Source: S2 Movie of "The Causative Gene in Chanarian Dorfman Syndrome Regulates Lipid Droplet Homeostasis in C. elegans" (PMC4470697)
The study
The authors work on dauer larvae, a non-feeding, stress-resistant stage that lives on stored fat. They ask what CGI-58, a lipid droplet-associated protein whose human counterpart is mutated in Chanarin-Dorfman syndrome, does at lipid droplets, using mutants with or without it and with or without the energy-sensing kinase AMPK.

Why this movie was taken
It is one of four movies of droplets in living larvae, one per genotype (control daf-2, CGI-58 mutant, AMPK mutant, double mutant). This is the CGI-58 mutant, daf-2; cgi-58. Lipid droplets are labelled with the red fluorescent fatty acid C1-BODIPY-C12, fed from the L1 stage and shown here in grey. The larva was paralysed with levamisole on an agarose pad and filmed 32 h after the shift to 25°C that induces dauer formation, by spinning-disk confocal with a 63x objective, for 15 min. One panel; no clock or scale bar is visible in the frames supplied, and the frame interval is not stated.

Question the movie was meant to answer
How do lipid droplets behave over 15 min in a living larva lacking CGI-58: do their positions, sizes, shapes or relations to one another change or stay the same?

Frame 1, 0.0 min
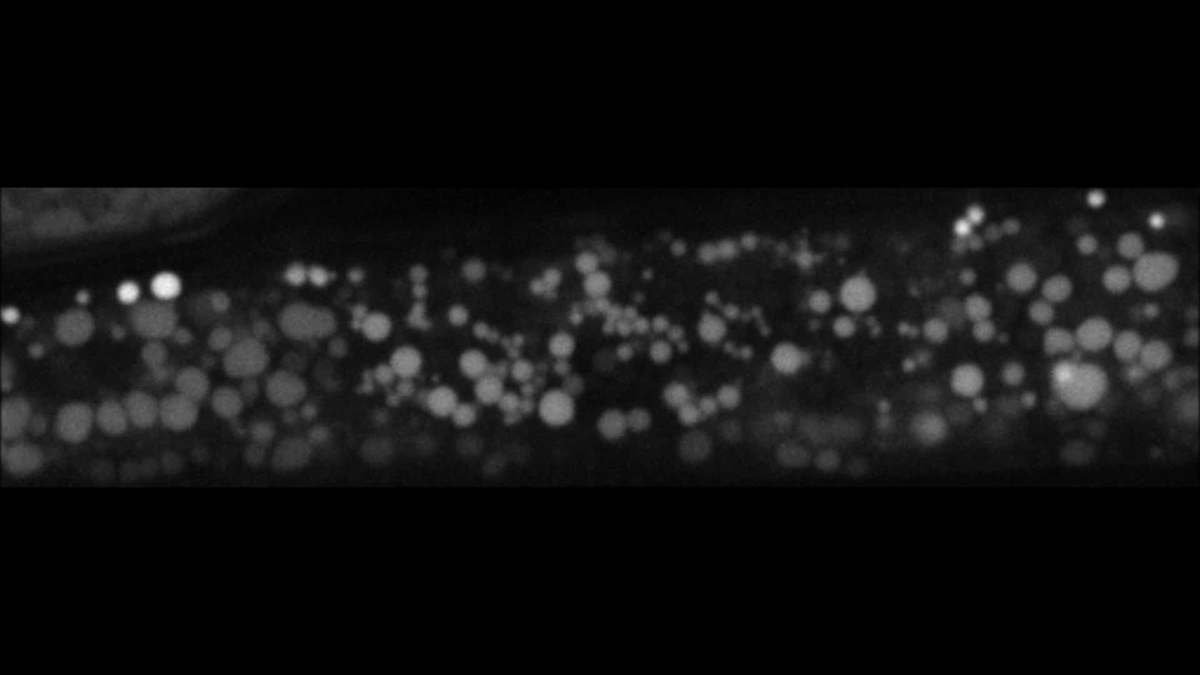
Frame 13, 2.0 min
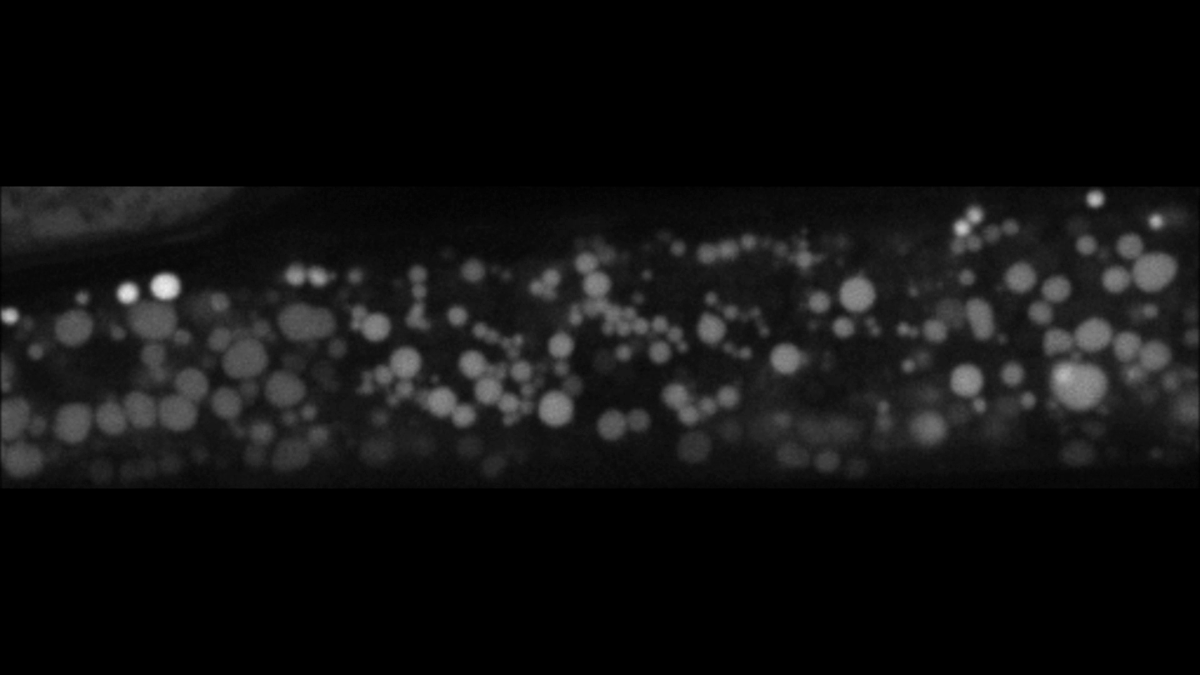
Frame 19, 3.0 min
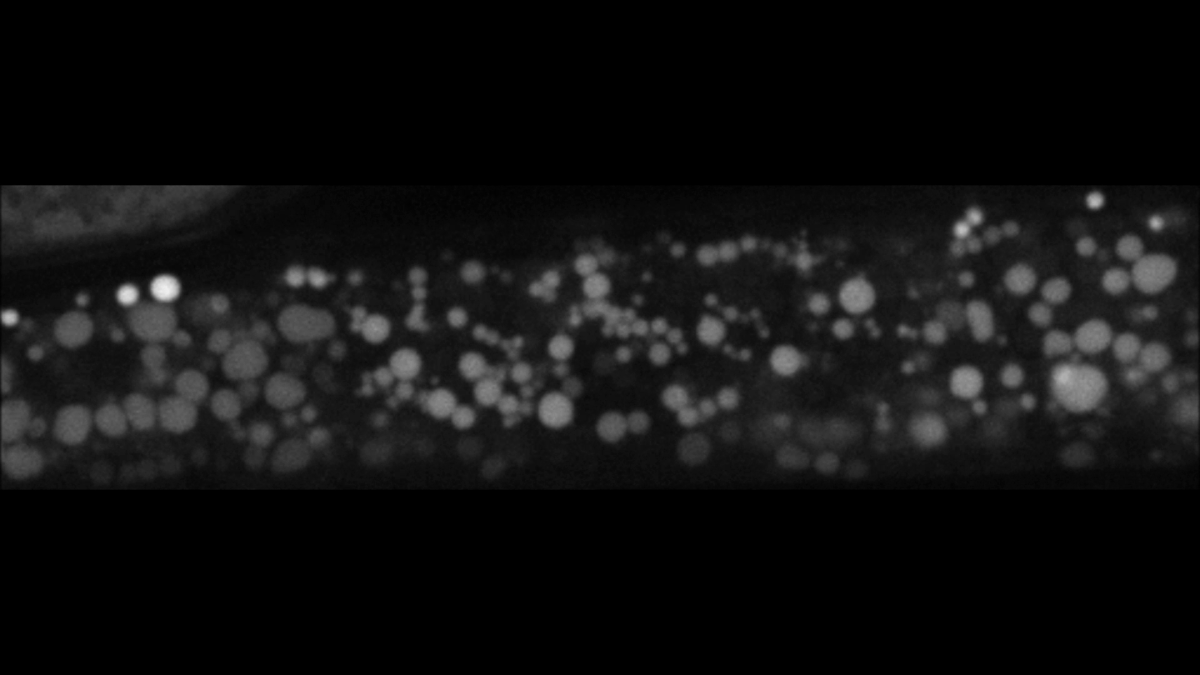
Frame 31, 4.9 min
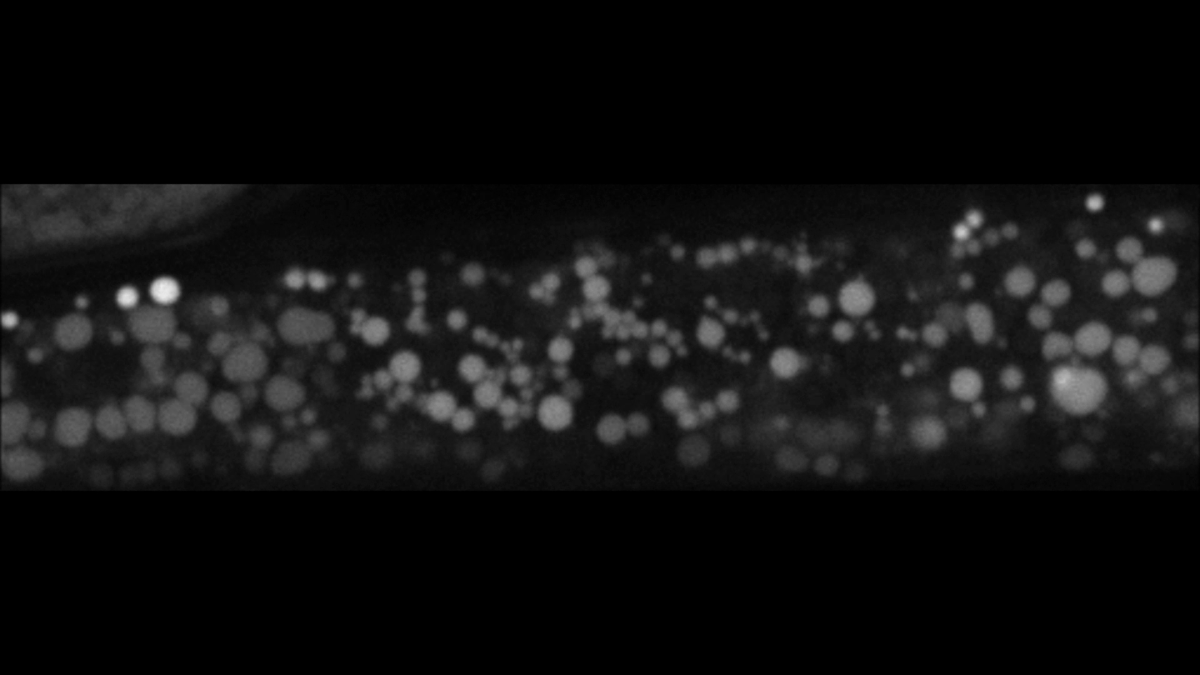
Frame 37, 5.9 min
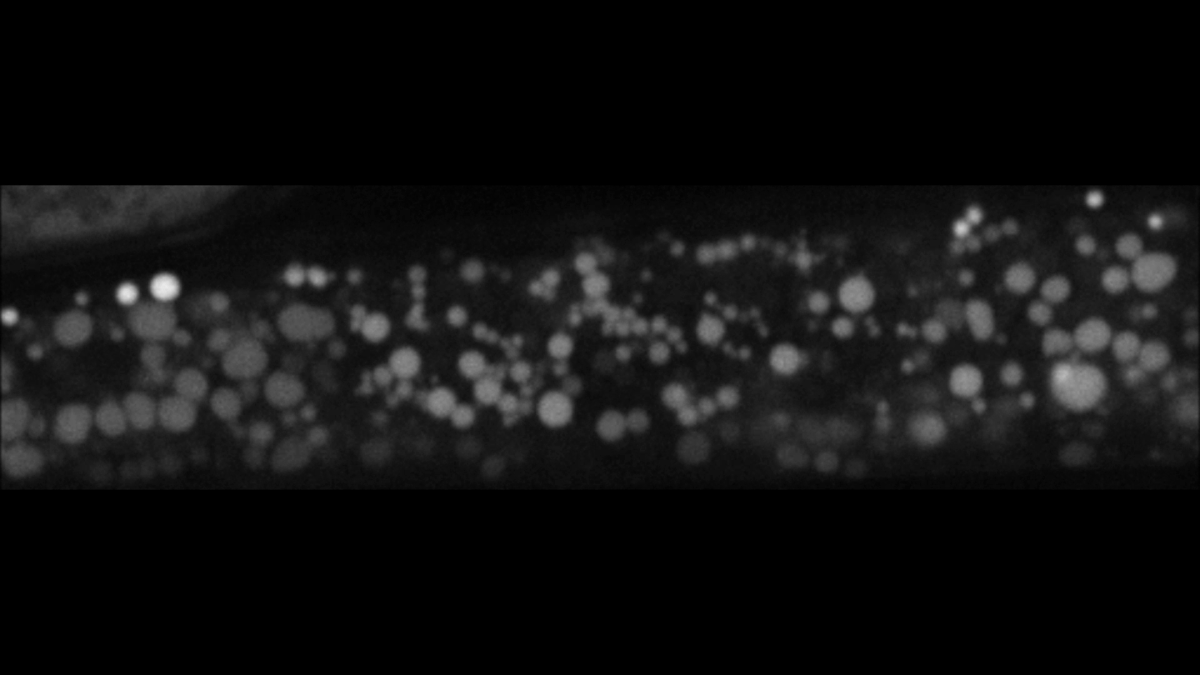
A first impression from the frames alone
A touching unequal droplet pair becomes one elongated, evenly labelled body within one minute. Seen: two contacting droplets with a notch and a signal dip at the join are replaced between about 1.0 and 2.0 min by one smooth body. No boundary returns through 15 min. The smaller partner does not shrink first. Established: transfer through CIDE-type contact sites shrinks the donor gradually, whereas coalescence is abrupt. Inference: the two cores joined, so droplets without CGI-58 can coalesce in a living, resting larva.

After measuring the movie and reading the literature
Two touching fat droplets merge into one
In a resting worm larva lacking the fat-droplet protein CGI-58, two touching fat droplets joined into one body in less than about a minute and stayed elongated for the next 13 minutes, the kind of fusion the paper filmed this movie to show.

What cannot be tested comes first. The files hold no z-stack, droplet-coat marker, second colour, fast imaging or replicate larvae, so a slide in depth, a hidden partition and the role of CGI-58 stay open.

Lipid droplets are oil drops wrapped in a single phospholipid layer. Touching drops can stay docked, or their surfaces can open and the oil join. The reported event is real and looks like the second outcome.

The file repeats each image six times, leaving 16 images about a minute apart. In the first two, a larger and a smaller droplet touch, with a dip at the join to 0.75-0.80 of the dimmer partner. In the third the dip is gone, and it stays gone in the 13 later images. The waist widens from 14 to 21 px. The body shortens while estimated volume holds within about 5%. The smaller partner does not shrink first, on only two prior images. Total dye signal fluctuated by about 11% before the event, and the partners were almost equally bright, so neither dye total nor even labelling settles it.

This is 1 of 2 clear events in this larva. The double mutant has 2 clear events and 2 probable ones. I found 0 among 70 scanned pairs in the control and 0 among 129 in the AMPK mutant. All ten scan hits printed there were inspected and rejected, including one scoring as high as a real event. The scan missed one clear double-mutant event, so these zeros are soft. Two larvae without CGI-58 against two with it cannot prove a cause. The control already has static oval and lobed droplets, and the paper reports unchanged droplet number (Fig 3B).

All 4 clear events are still non-spherical when filming ends. A free oil drop this small should round almost at once (established physics). Crowding, the surface layer and stiff surroundings cannot be separated.

The source paper made these movies to show this. Its text reports more encounters without CGI-58. Fig 5A shows this movie with two arrowheads matching my two events. I found no single-event kinetics there. Adipocyte work already describes joining within one frame, conserved volume and rounding times up to 17.5 min (PMC3009727). Yeast mutants show live fusion absent from wild type (PMC3145623).

The observation stands; coalescence is about 88% likely. The finding is the paper's own, and slow rounding is a known kind of behaviour.

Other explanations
1) One droplet sliding over the other in depth: about 7%. Against: waist widens, estimated volume holds, no brighter overlap zone, neighbours do not refocus. Not excluded without z.
2) Tighter docking or hemifusion with an unresolved partition: about 4%. Against: join at 0.97-1.00 of core signal and a wider waist. Not excluded without a coat marker.
3) Gradual CIDE-type transfer from small to large: about 1%. Against: equal small-partner radius in the two prior images, elongated product. The source paper says C. elegans has no clear CIDE orthologues.
4) Focus jump, drift, splice or compression: under 1%. Repeated images are real but do not create the change.

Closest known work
PMC4470697 (source; opened): same movie, same events by arrowhead, same conclusion. Differs: no per-event kinetics found.
PMC3009727 (nearest independent paper; opened): drug-triggered fusion in 3T3-L1 adipocytes. Same: surfaces join within one frame (10 s), volume conserved, surface lost within 30 s, and about a quarter of events round slowly over 10 s to 17.5 min. Differs: cultured cells, triggered, 3D data. It warns that 69.9% of apparent fusions in rendered images were separate droplets in single planes.
PMC3145623 (opened): live fusion in yeast mutants with raised phosphatidic acid, about 10 of 200 adjacent pairs, none in wild type.
PMC12692553 and PMC4755750: seen in search listings only.
LEFT AS NEW: only the per-event measurements, and slow rounding seen in 4 events in 2 living larvae.

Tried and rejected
1) A loose pair scan was noisy and missed E1.
2) The strict scan ranks E1 and E2 as the top two in this movie but misses D2 in the double mutant. Its best control score (0.17) equalled E2's; inspection showed background near the field edge, with no droplets there.
3) The step map shows E1, E2, D1 and D2, with field-edge artefacts. Its hot spot in the control (near x 690, y 360) is gradual droplet motion; no pair merges.
4) Two-sphere fits failed for E2 after fusion, so D1 and D2 were not fitted. The waist measure failed for E2 before fusion and for D2 throughout. Aspect ratio was used instead.
5) Core mixing from brightness: not testable, partners too alike.

